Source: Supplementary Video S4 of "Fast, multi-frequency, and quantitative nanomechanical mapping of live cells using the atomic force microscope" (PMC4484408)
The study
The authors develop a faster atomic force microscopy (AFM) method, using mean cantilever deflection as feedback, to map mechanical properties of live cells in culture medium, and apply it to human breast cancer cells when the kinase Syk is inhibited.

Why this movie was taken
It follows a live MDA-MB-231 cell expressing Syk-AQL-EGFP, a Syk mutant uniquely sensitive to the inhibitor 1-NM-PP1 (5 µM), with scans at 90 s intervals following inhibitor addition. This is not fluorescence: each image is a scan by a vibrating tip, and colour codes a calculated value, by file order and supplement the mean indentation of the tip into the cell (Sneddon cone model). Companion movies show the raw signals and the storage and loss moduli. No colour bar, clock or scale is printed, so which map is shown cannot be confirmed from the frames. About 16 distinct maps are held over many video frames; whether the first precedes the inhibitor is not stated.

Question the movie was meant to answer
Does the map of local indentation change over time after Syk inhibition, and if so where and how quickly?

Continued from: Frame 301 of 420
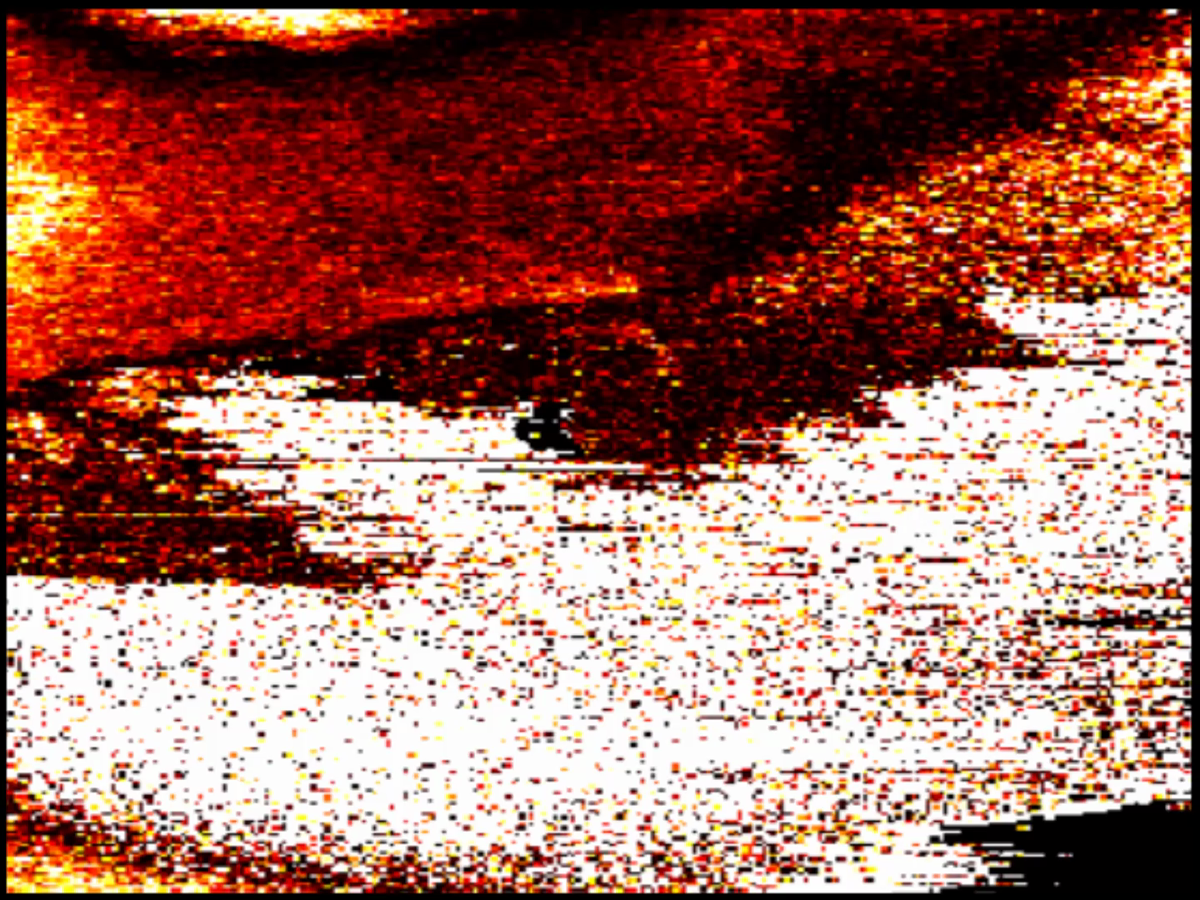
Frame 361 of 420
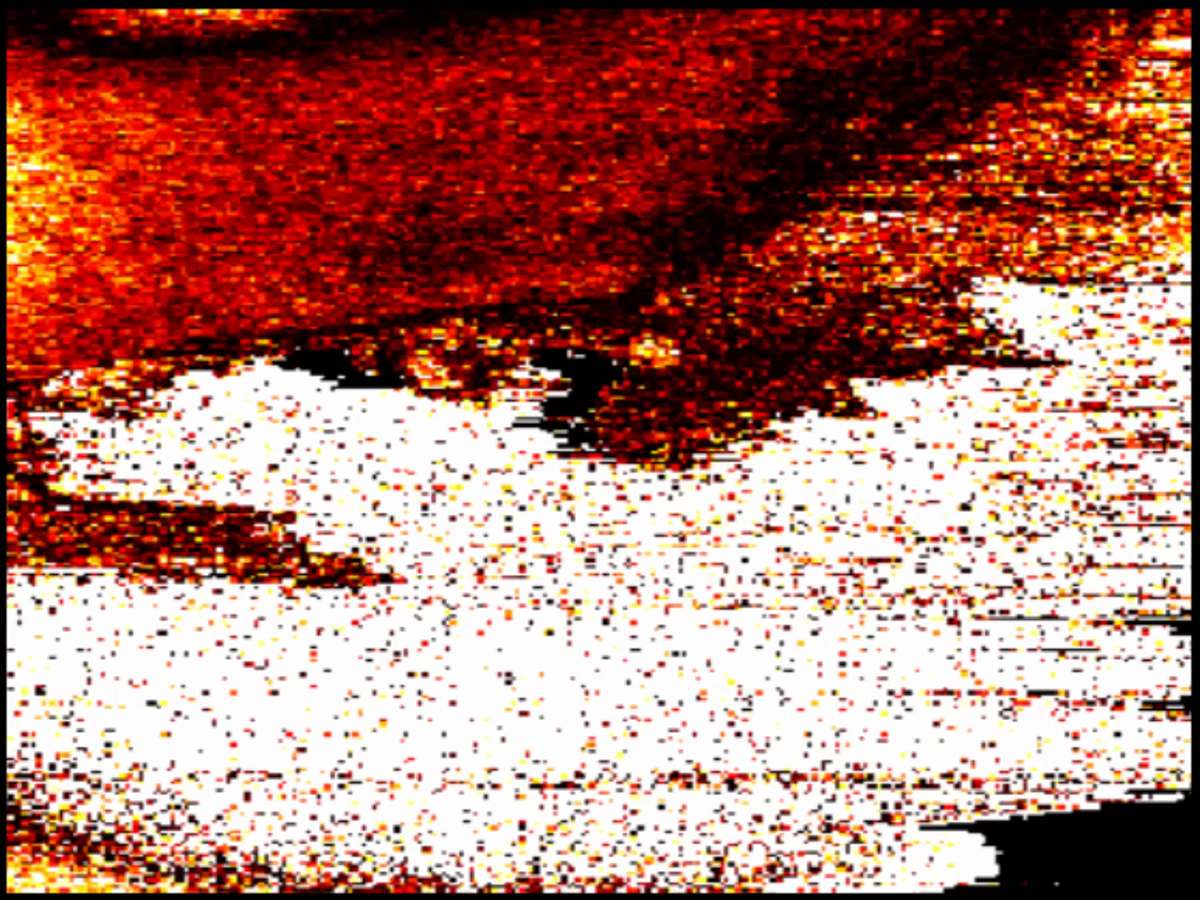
The cell keeps losing its torn periphery, now mainly by erosion of the side lobe from the inside. The gap eats into the lobe's body-facing side, slowly at first, then nearly halving its width between the two maps, while its outer edge hardly moves. The remaining strip is still joined to the body by a thin strand at the scan edge, so it is not detached. Its outer edge is probably held by adhesions or retraction-fibre-like remnants as the sheet behind it withdraws; a simple pull from the outer edge inward would have moved it. The second lobe shortens only slightly, but a notch cuts toward the body.

The body's thin soft border stays nearly still, so the pulling-in has slowed there while the tear continues. The body's side patch stiffens slightly, then softens again, and the stiff patch at the scan edge disappears, fitting fluctuating tension.

The near-zero spot persists, enlarges and is joined by another along the receding edge. This makes a one-off failure less likely and suits loose torn material giving no stable contact. Syk-AQL's role is still unproven.

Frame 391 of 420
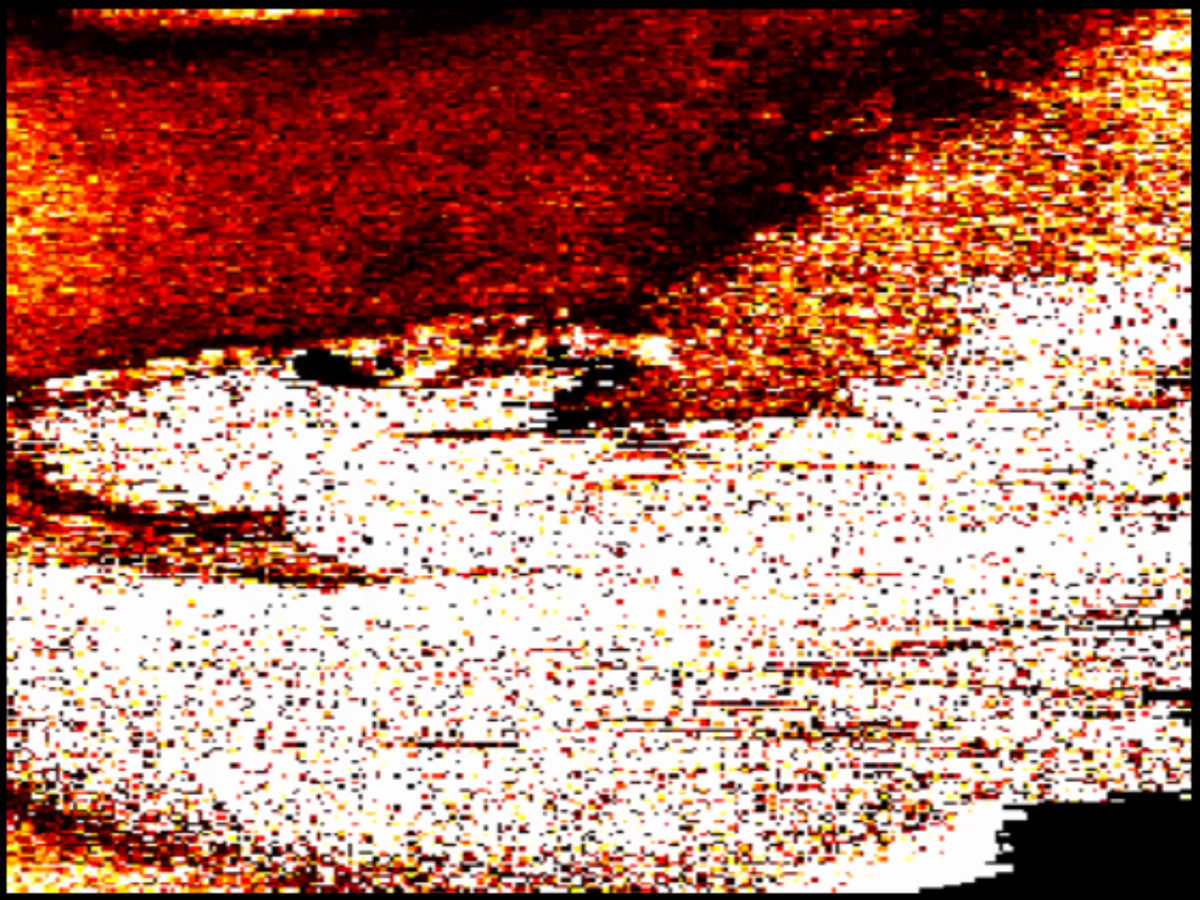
The cell's remaining lobe now reads much stiffer while the body behind it stays soft. The tip sinks less across nearly the whole lobe, including parts that were soft one map earlier, and a sharp oblique boundary separates the lobe from the soft band of the body. Much of the body reads slightly softer, so a uniform calibration shift cannot explain both. The lobe is probably thinning as its contents drain or retract, so that the tip increasingly feels the rigid dish through it; true stiffening by stretched actin, or unstable tip contact on a partly lifted sheet, could look similar.

The lobe's free edge also draws back toward the body, faster than before, whereas the body's border barely moves. The side lobe keeps its far tip but becomes patchy and streaked, consistent with anchored remnants thinning out. The near-zero spots shrink or change shape, as loose torn material might. Continued loss fits weakened adhesion after Syk-AQL inhibition, but repeated scanning could also cause it.

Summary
An adherent MDA-MB-231 cell resists the tip through its actin cortex, myosin tension and anchorage to the dish, although thickness and the rigid dish also affect the reading. The movie holds 14 maps of 30 frames; at 90 s each it spans roughly 20 minutes, but the delay after drug addition is unknown. Although listed as indentation, the map behaves as an elastic modulus, with a companion map as its indentation counterpart. The cell starts with a stiff body and a soft belt (frame 1). In the first post-inhibitor map (frame 31) the body has softened, with indentation up about fourfold if the scale is linear, and the belt has stiffened. The belt stiffens further (61), then softens again by frames 91–121 (nominally 4.5–6 min). The body stays soft with small fluctuations, while a thin, stiffer-reading fringe is left at the ragged flank (181–241). A soft band forms in the lamella by frame 241 (about 12 min), a hole opens within it at frame 271 (about 13.5 min), and by frame 301 (about 15 min) it reaches open dish. The gap widens through frame 391 (about 20 min), where the remaining lobe reads stiffer, probably because it thins, and retracts.

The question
The movie answers partly. Local mechanics clearly change over time, and on the modulus reading indentation is this map's inverse. The largest change lies between frames 1 and 31: the body yields much more and the belt less. It is present in the first post-inhibitor map, but the missing drug-addition time prevents a precise delay. Body softening persists; the belt change is transient, reversing by frames 91–121. Slower changes follow at the ragged flank (181–241) and torn lamella (271–391). Softening of the body agrees with other work in which Syk expression stiffened these cells [PMC5431511]. The movie does not show that Syk inhibition caused it: there is one probable baseline map, no vehicle or inhibitor-insensitive control, and possible tip damage. If the listed title were right after all, soft and stiff would swap, but the reading on rigid dish and the relation between companion maps argue against that.

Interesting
First, the lamella tears from the inside, within a band that was its softest zone one map earlier (241–271), and its outer edge stays put. Loss of internal support may therefore precede rupture, with peripheral adhesions outlasting the sheet behind them. I am confident of the gap and its place, but unsure of adhesion. Paxillin and membrane imaging during inhibition, with and without scanning, would separate adhesion failure from tip damage.

Second, the body and belt respond in opposite directions at first (1–61), and only the body's change lasts. Syk might hold cortical tension over the body, so that its loss briefly shifts load to the periphery. Confidence is high for the opposite changes, low for the cause. Fibre-like ridges in the companion deflection map suggest that actin bundles reorganise at the flank and body border. LifeAct and myosin light chain imaging with AFM height maps, plus blebbistatin, would test this.

Third, the lamella has a small patch of saturated and near-zero values in frame 1, no longer evident at frame 31. Local thinning or holes might therefore arise without the drug and sometimes heal. Confidence is low, because lost tip contact looks similar. Long pre-drug and vehicle recordings with membrane imaging could measure how often they open and close.

